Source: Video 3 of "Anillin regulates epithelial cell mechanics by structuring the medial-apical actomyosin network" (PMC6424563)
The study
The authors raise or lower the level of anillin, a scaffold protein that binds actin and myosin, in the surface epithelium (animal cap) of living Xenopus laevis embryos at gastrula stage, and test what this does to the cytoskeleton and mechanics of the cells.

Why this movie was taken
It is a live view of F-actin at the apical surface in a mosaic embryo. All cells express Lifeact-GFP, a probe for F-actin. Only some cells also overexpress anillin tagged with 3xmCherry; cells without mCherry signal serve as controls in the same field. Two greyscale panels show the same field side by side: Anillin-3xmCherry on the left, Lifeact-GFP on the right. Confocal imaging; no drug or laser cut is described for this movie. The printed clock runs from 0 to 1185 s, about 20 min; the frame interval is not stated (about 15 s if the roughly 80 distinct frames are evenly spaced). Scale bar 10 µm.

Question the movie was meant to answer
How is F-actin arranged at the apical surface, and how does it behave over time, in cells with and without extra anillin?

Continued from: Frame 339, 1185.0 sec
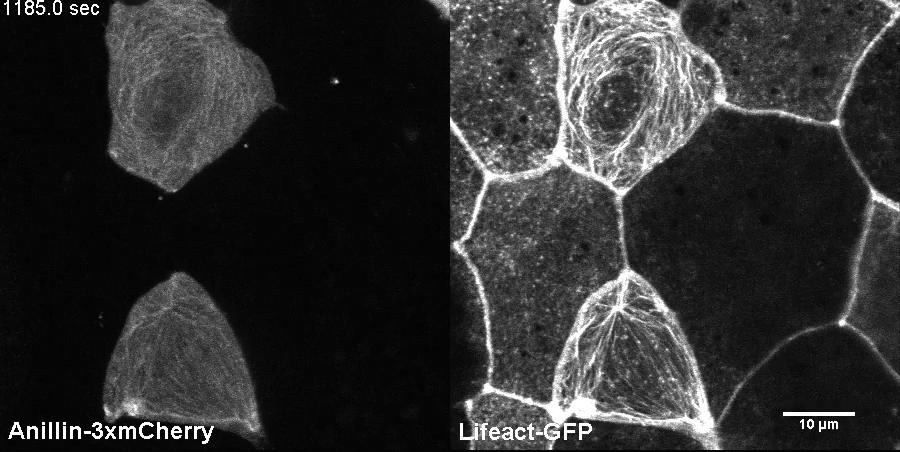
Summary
The gastrula epithelium carries tension through actomyosin at its junctions and through a thinner medial-apical cortex. Two anillin-overexpressing cells add dense medial-apical F-actin fibres to this system, with Anillin-3xmCherry in a similar pattern. The fibres are present from 0 s and persist for 20 min while their layout changes. In the spindle-shaped cell they start transverse, then from about 390 to 405 s gather into a fan aimed at one corner, sharpest at 540 to 585 s. Strands branch from the tip by 840 s, and by 1185 s they spread from a node about 5 µm inside it. The cell meanwhile goes from a roughly 30 µm spindle to a dome about 21 µm tall and 21 µm wide at its base. This is not constriction: its apical outline grows by about a quarter (about 273 to 342 µm²), mostly between 465 and 705 s. F-actin also surges in both anillin cells, peaking near 570 s in the upper cell and 705 s in the spindle-shaped one, while the large control cell hardly changes. The upper cell's fibres settle into a whorl around a sparse centre, which loosens after 630 s and re-forms. Crosslinking by anillin probably contributes, as may pulling by myosin; purified anillin can also contract actin bundles without a motor (PMC8319318). Myosin and force were not measured. Drift, strongest around 480 to 555 s, and surface tilt complicate shape and brightness changes. Control cells keep junctional F-actin with haze, puncta or rods.

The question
The movie answers the arrangement question clearly for this field: high-anillin cells carry long medial-apical fibres as well as junctional F-actin, whereas controls carry mainly junctional F-actin and short apical structures (0, 840 and 1185 s). Other movies of the study show the same contrast between control and anillin-overexpressing epithelia. It answers the behaviour question partly. The arrays last and re-aim, from transverse (0 s) to fan (495 and 555 s) to branched node (1185 s), while control puncta and rods flicker without forming comparable arrays. It does not show filament turnover, contractility or how the arrays first formed. Another movie of the study shows medial fibres appearing within about 8 min when jasplakinolide stabilises F-actin, so slower turnover is a reasonable explanation. Only two anillin cells are followed, control Lifeact brightness varies, and drift and focus limit finer claims.

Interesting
1. The fan gathers within a few µm of a vertex where a control-control junction ends. Vertices may anchor medial bundles; fibres also radiate from a vertex in another anillin-overexpressing epithelium in the study. I am confident of the geometry, less so of the anchoring. Cutting the bundles or the vertex with a laser and measuring recoil, with vinculin imaged, would test it.

2. The spindle-shaped cell widens, gains area and gains F-actin, the junction linking the anillin cells lengthens from about 7.5 to 11 µm, and the control-control junction at the fan vertex goes from straight to arched. Medial arrays may shift load between neighbours, or neighbours may stretch the cell. The large control cell's area is steady from 555 to 705 s, but another control neighbour appears about a tenth larger by the end, so tilt may contribute. Z-stacks with junction cuts, repeated in mosaics without extra anillin, would separate these.

3. Anillin and F-actin accumulate at the spindle cell's base corners: at the fan vertex from about 915 s, with anillin partly faded by 1035 s, then as a knob beside the other base vertex from about 1035 s, with anillin peaking near 1125 s and still high at 1185 s. These could be local Rho-driven assembly, a membrane bulge or a fold. Confidence in the cause is low. Active-Rho and membrane probes with z-stacks would distinguish these.

